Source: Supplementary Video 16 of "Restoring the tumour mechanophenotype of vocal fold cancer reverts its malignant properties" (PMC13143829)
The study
The authors compare patient-derived vocal fold cancer cell lines from an early (T1) and an advanced (T3) tumour with non-cancerous human keratinocytes (HaCaT, called NC). They examine how the cells attach to each other and to the matrix, how they move, and how they respond to mechanical stimulation.

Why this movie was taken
It belongs to a set of live recordings of cell clusters given antibodies against adhesion proteins. Here NC cells on plastic coated with collagen and fibronectin receive DECMA-1, an antibody used to block the cell-cell adhesion protein E-cadherin. The caption says it was added to the growth medium at 17 h; whether this is counted from the start of filming is not stated. Single panel, label-free transmitted-light images in grey, no fluorescent marker. Incucyte S3, ×20; the caption gives one image every 60 min for 23 h, but the file has about 54 distinct frames, so the real interval is uncertain. No clock or scale bar is visible in the two frames checked.

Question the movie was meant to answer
Does the anti-E-cadherin antibody change the shape, movement or mutual contacts of these cells, and if so, how?

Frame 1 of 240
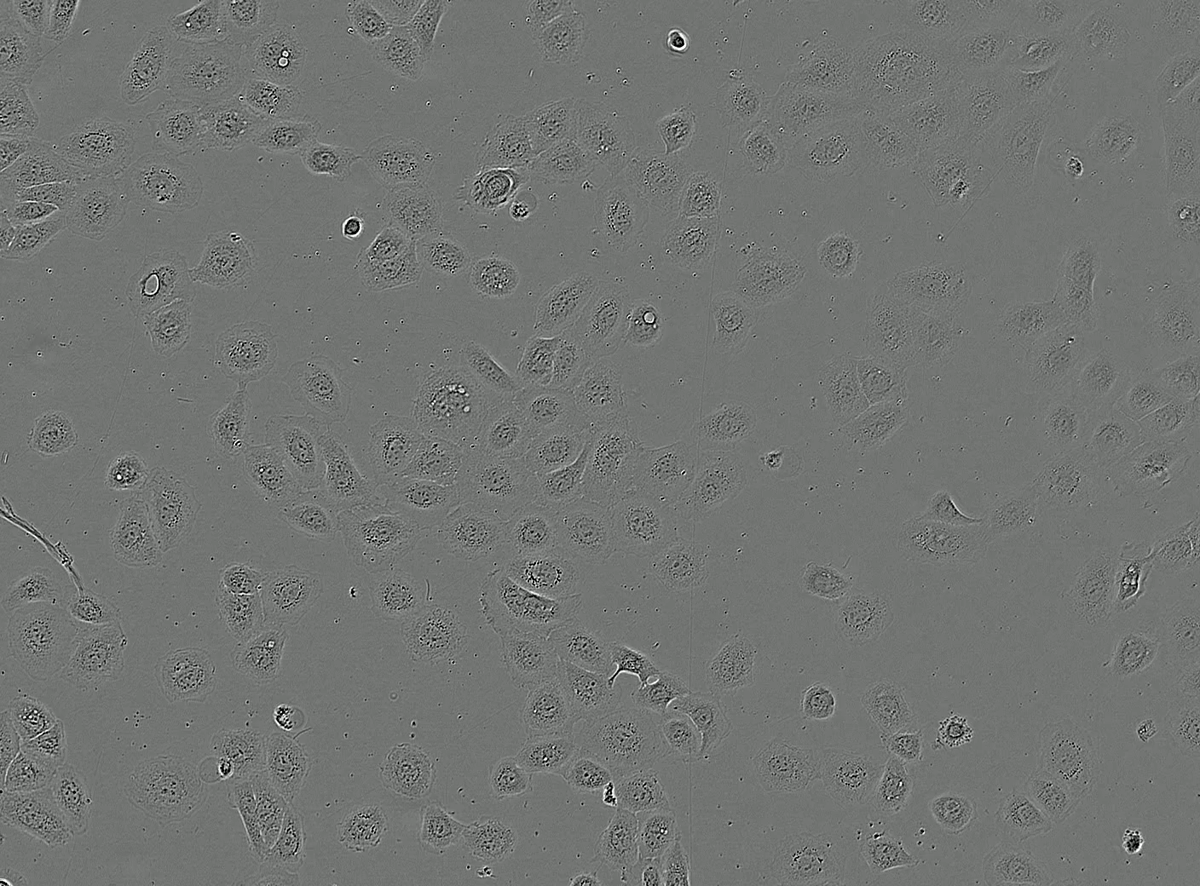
These are HaCaT keratinocytes, non-cancerous skin epithelial cells that hold two kinds of adhesion in balance. Integrins grip the collagen and fibronectin on the plastic, letting each cell spread and crawl. E-cadherin on one cell binds E-cadherin on its neighbour and, through catenins, ties the two actin cortices together. In other work, these junctions gather keratinocytes into cohesive islands and restrain protrusion where cells touch. DECMA-1 binds the outer part of E-cadherin and should weaken that link without directly touching integrins, so cells might scatter, lengthen or move more independently. Desmosomes, which rely on other cadherins, could still hold neighbours together.

At this point the culture is subconfluent and well attached: most cells are flat, with a granular centre around the nucleus and a thin, broad lamella spread over the matrix. Many sit alone, while others form pairs, short chains and a loose central cluster whose edges abut, so cell-cell contact has begun but no continuous sheet exists. A few compact, refractile cells are probably dividing, poorly attached or dying; one frame cannot separate these. The image has no E-cadherin label, so touching borders do not prove mature junctions. The file holds 23 separate images, matching the hourly 23 h of the caption, so this first image should come well before the antibody at 17 h.

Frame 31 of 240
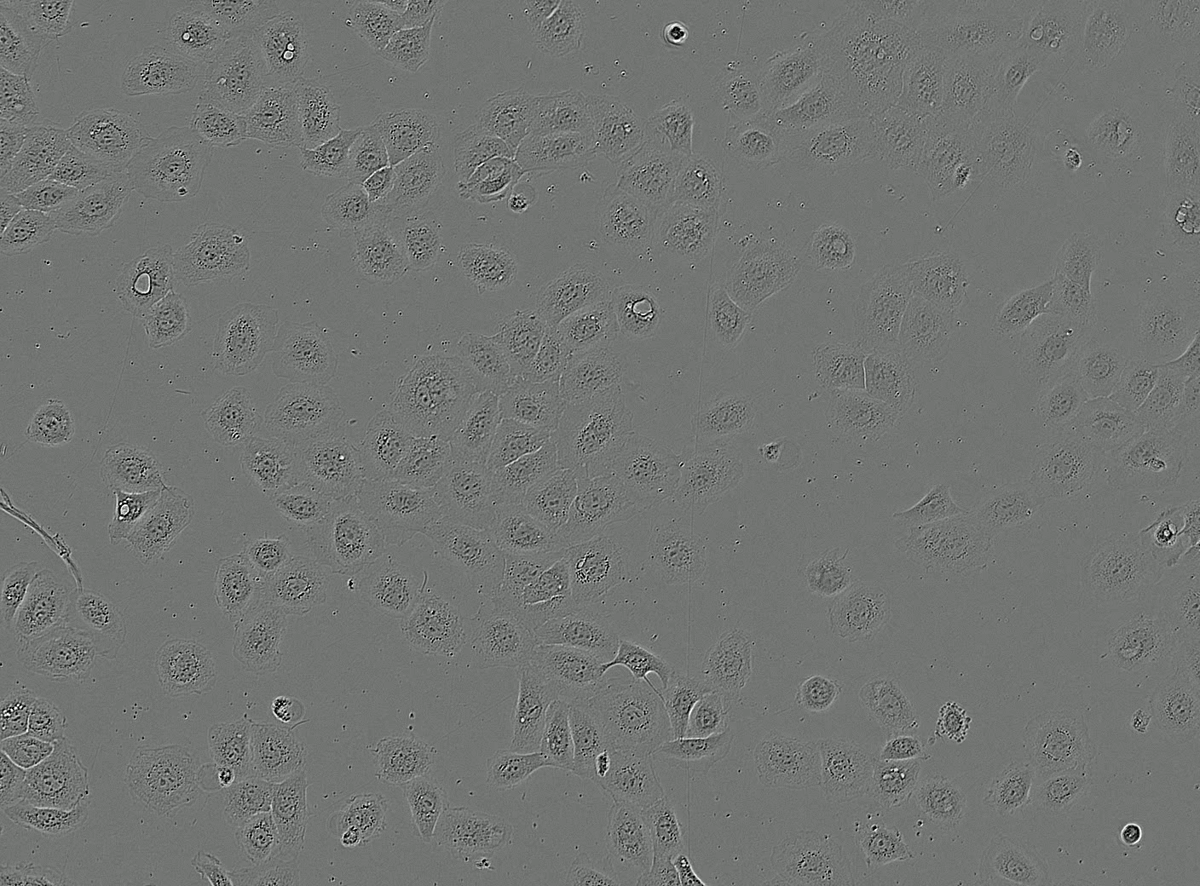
The keratinocytes are crawling and exchanging positions while mostly staying in contact, so the junctions look dynamic rather than loosened. In the central cluster, neighbours slide and reshape along shared borders without dispersing. Below it, a loose chain of rounded cells draws together into tall cells packed side by side, one still joined to the rest by a narrow bridge. The neighbouring star-shaped cell stretches between its attachments, its concave edges suggesting actomyosin tension held by adhesions at its tips. Near the upper left, separate cells gather into a tighter group. Many isolated cells barely travel, probably because their lamella spreads in all directions without a stable front.

Several compact, refractile cells persist across these images without visibly dividing, making poor attachment or death likelier than mitosis for those.

No scattering is evident. Only about 3 h have passed at one image per hour, so this is behaviour before the antibody and the baseline against which its effect must be judged.

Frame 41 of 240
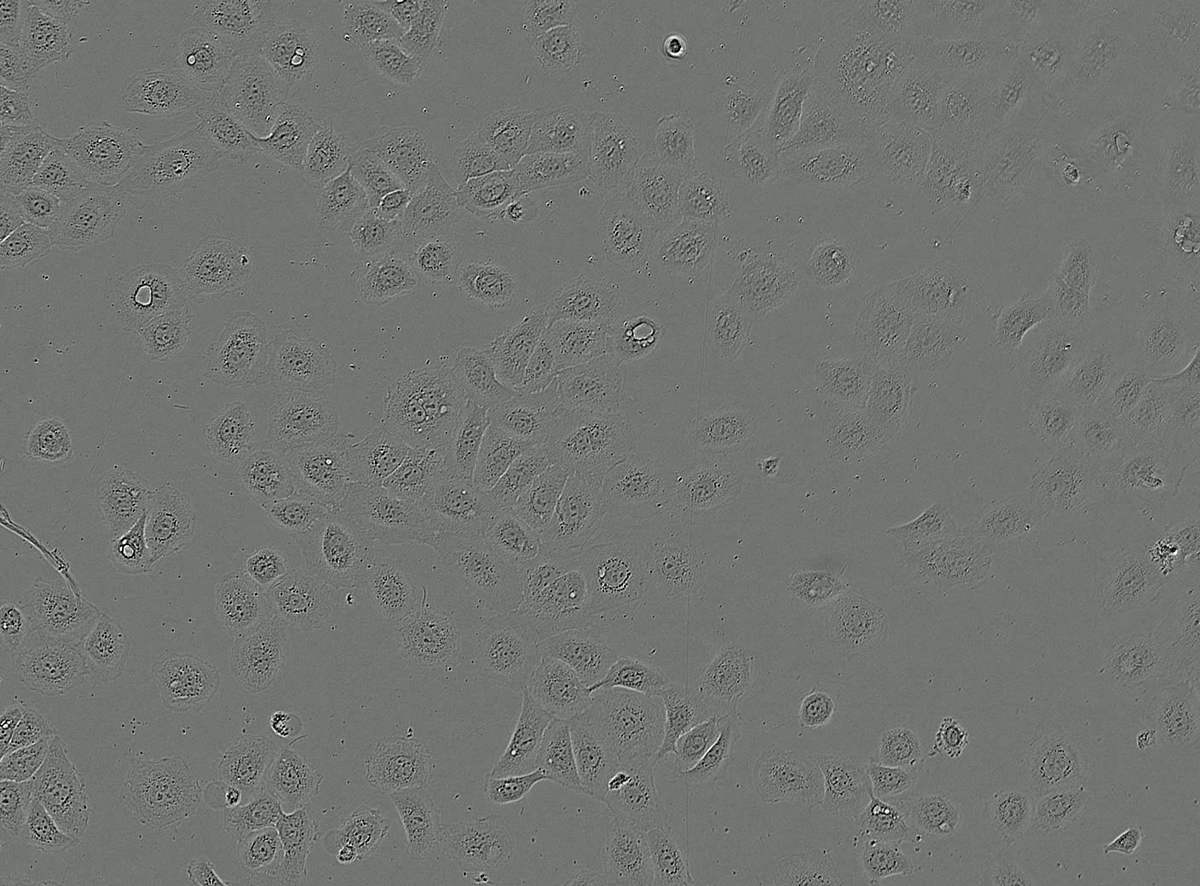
The keratinocytes keep remodelling as a cohesive group. In the central cluster, neighbours shift into a row of longer, slanted cells lying flank to flank along sharply outlined borders, and the group does not break apart. Below it, a tall cell extends until it meets the cell on the narrow bridge, which stays attached. The star-shaped cell loses its thin arm and becomes a tapered spindle pressed against its neighbours. Probably one adhesion let go and actomyosin pulled that arm in, while its other contacts held.

Attachment to the matrix changes cell by cell. Near the lower right, a compact refractile cell has flattened into a small angular one, so the earlier reading of such cells as poorly attached or dying does not fit them all. Right of the central cluster, one cell carries a ring of refractile vesicles packed around its nucleus, which makes it look compact, yet a very thin lamella still surrounds it; it is spread and probably healthy, its organelles simply gathered near the centre.

Loss and gain of single contacts is ordinary turnover, not evidence of E-cadherin blockade.

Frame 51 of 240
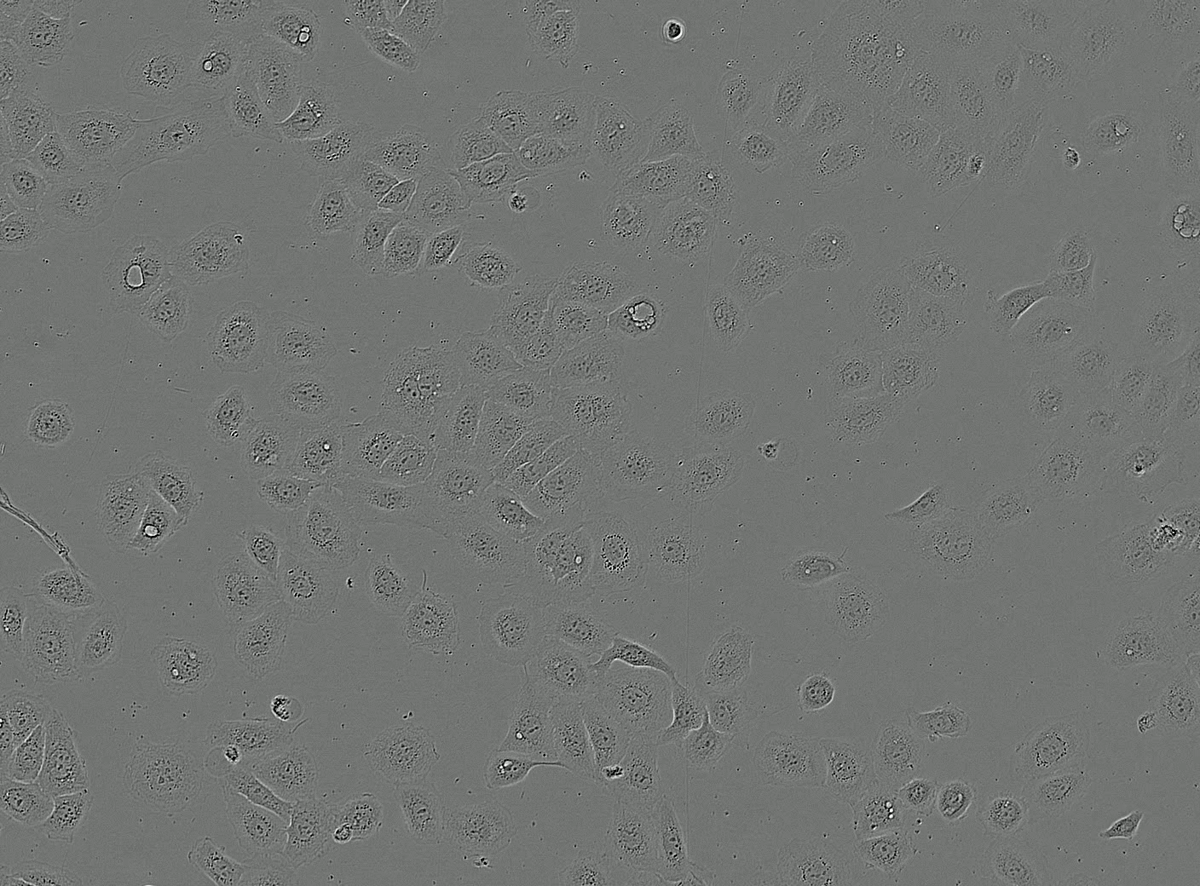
The keratinocytes keep their contacts while redistributing tension among them. In the central cluster, the slanted neighbours narrow and line up more tightly, and their shared borders become straight and nearly parallel. That fits cells bound along their flanks and pulled taut by cortical actomyosin, although crowding could also straighten the borders.

Below the cluster, the cell on the narrow bridge rounds its body and draws the bridge into a longer, thinner process without losing hold. The tall cell beside it flattens and broadens, while the spindle lengthens along its rounded neighbour and reaches toward the next cell. Near the right edge, another cell extends an arm that meets its neighbour.

The cell right of the central cluster with vesicles ringed around its nucleus shows its broad, thin lamella more clearly, as expected of a living, spread cell.

Stretched links that hold suggest working cell-cell adhesion, but desmosomes could contribute. At about 5 h this is still the pre-antibody state.

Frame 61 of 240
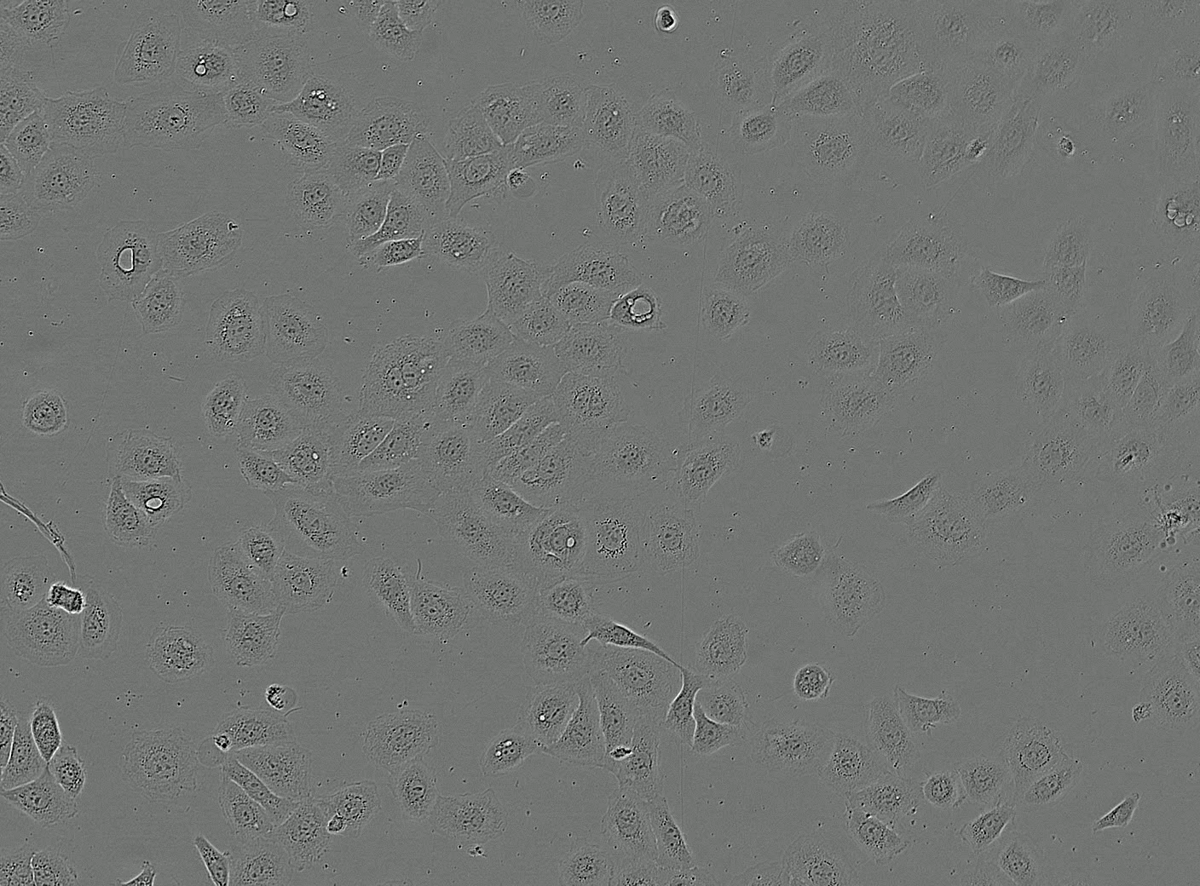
The keratinocytes rearrange partners without leaving the group. Above the central cluster, three cells that stood side by side turn around one another: one swings beneath its neighbour to lie crosswise, while the middle cell stretches a tapered tail between them along a curved border. A fourth cell now abuts them. Junctions that slip and re-form while integrin attachments shift would allow this, although desmosomes could also hold the cells.

In the central row, the slanted borders become fainter as the cells broaden, so the tautness inferred earlier has probably eased. Below, the spindle's tip now joins the next cell, which narrows as if pulled.

At the left edge, a spread cell has become a dark, compact body pinched between two broad ends, most likely a cell in late cytokinesis with two daughters forming. In the packed group below it, cells become more compact and their contacts open in places. That loosening is local, before the antibody is due, and so belongs to ordinary turnover.

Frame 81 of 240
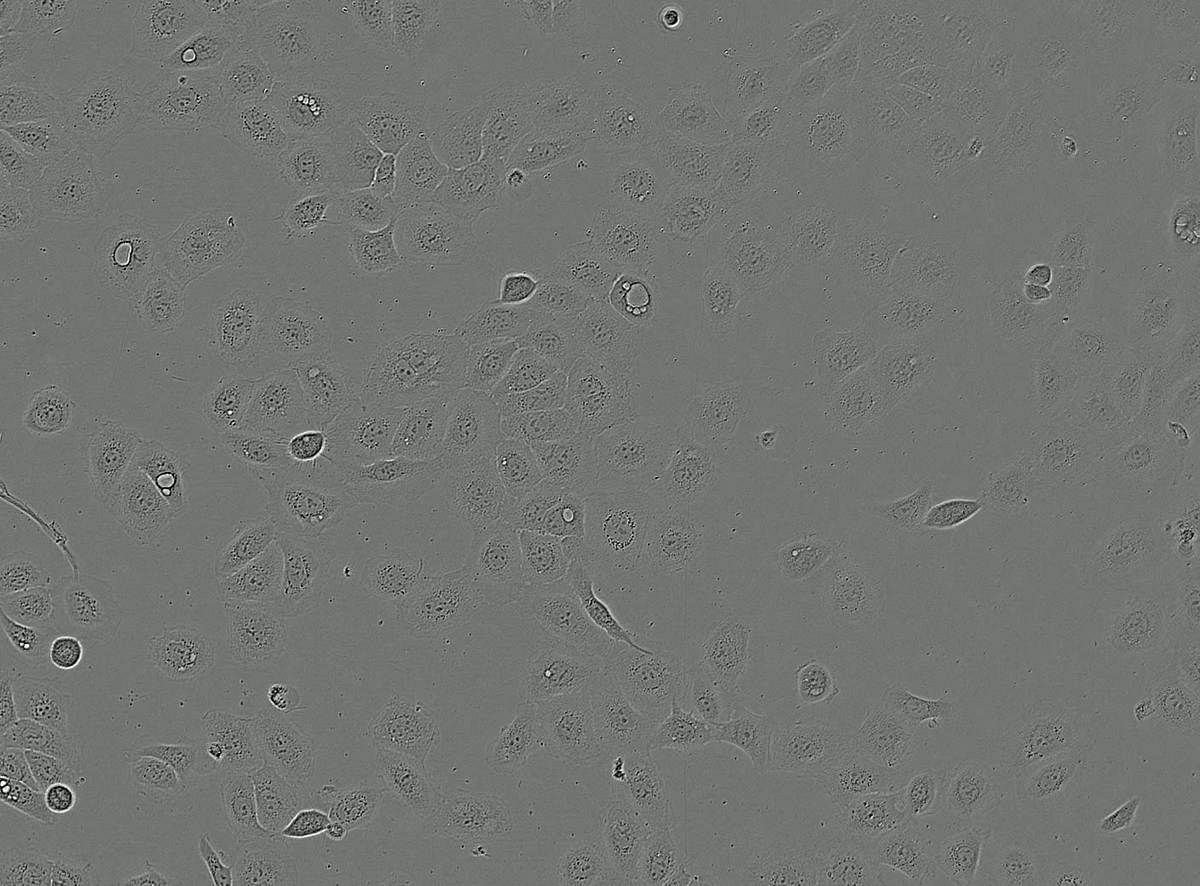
The keratinocytes are dividing at several sites, so the island grows from within while its members keep rearranging. Near the lower left, a broad, isolated cell rounded into a smooth refractile sphere and then flattened into two small cells sharing a fresh border: a complete mitosis within about 2 h. In the upper right, two cells became rounded doublets that have since respread, and another doublet now sits beside the packed right-hand cells. A cell left of the central cluster is rounding on fine radial strands, probably retraction fibres still anchored to the matrix and marking entry into mitosis.

At the left edge, flat cells, one more than before, replace the pinched dark body, as completed cytokinesis would leave.

Below the cluster, the spindle has let go of the next cell and moved up, leaving a tapered tail. Most borders persist, and new daughters stay in contact, so the baseline here combines growth with cohesion.

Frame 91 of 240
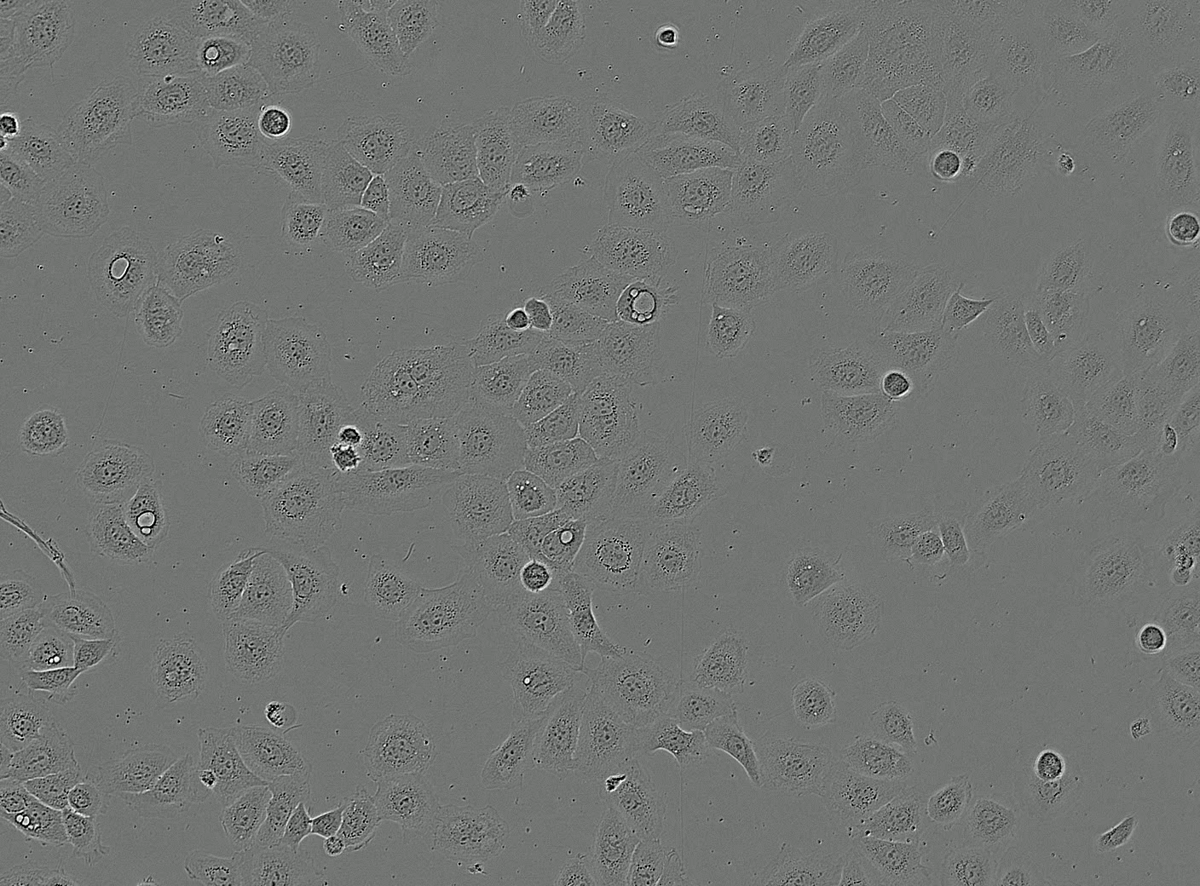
The keratinocytes are still proliferating, and their neighbours keep hold of one another as dividing cells round up. At the top of the central cluster, a compact refractile cell has become two rounded cells side by side, consistent with recent cytokinesis. The cell I read as entering mitosis is now two small bodies. Its fibres are gone, and one body is knobbly: probably a daughter blebbing as its actomyosin cortex relaxes after division, although cell death would also fit.

Earlier rounded cells at the lower left and the doublet at the upper right have flattened into adjoining cells, so integrin-based spreading recovers after division. New spheres elsewhere, including one wedged among the lower central cells, probably mark further mitotic entry.

In the central cluster, borders sharpen again around polygonal cells meeting at corners. The spindle shortens its tail and broadens, suggesting rear release. Contacts close as well as shift, so blockade-driven scattering remains unsupported.

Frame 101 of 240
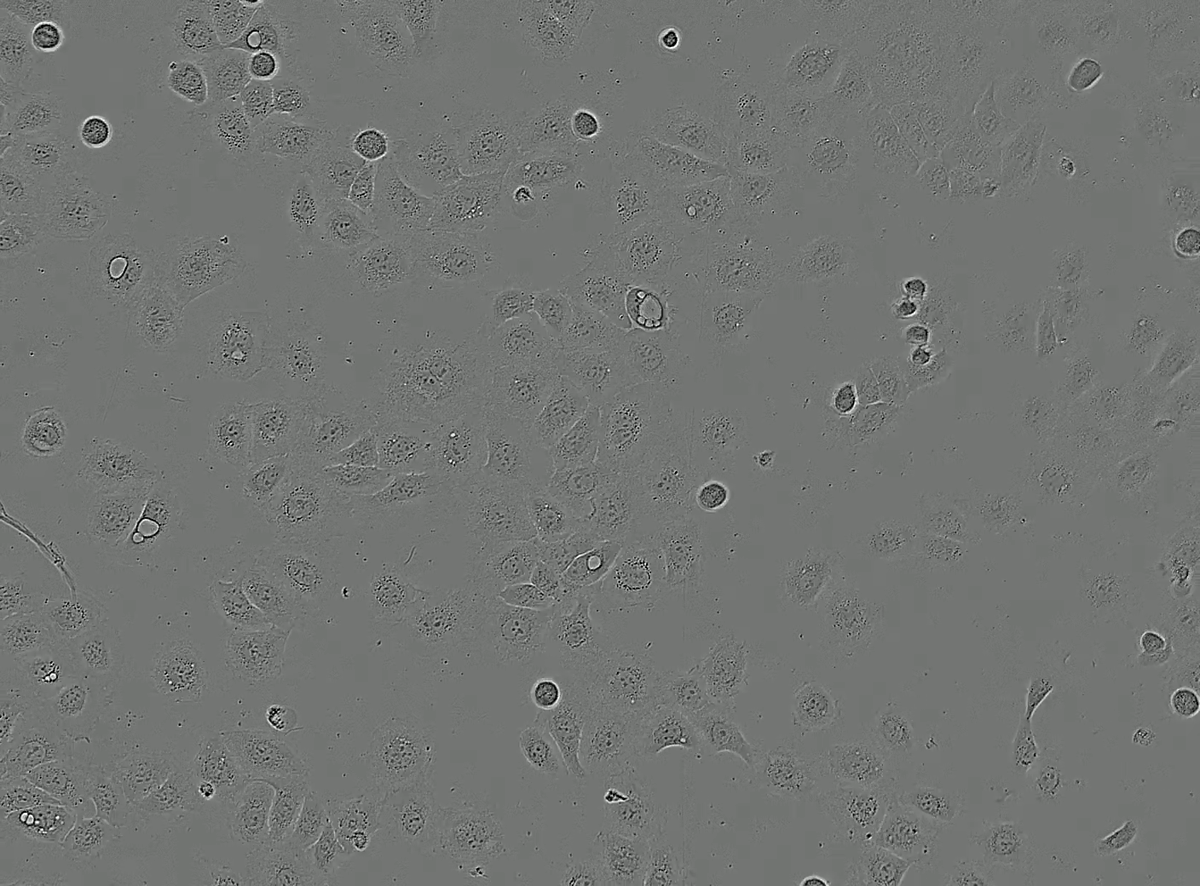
The keratinocytes finish one round of divisions and begin another, and most daughters re-enter the epithelium rather than leave it. Left of the central cluster, the knobbly pair has flattened into two small cells with a sharp shared border, so the blebbing was post-mitotic and not death. The two rounded cells at the cluster's top have also respread, still touching. The sphere wedged among the lower central cells has apparently given way to small adjoining cells. To the right, two fresh doublets sit end to end, consistent with neighbours that divided close in time, and new spheres elsewhere probably mark mitotic entry.

In the central cluster, many borders have become fainter as the cells flatten and broaden, probably because cortical tension or border height falls. Weakened E-cadherin adhesion could look similar, but these cells do not disperse.

The strongly vacuolated cell at the cluster's edge has lost most of its radial fibres yet remains among its neighbours; vacuolar stress or cell engulfment are possible.

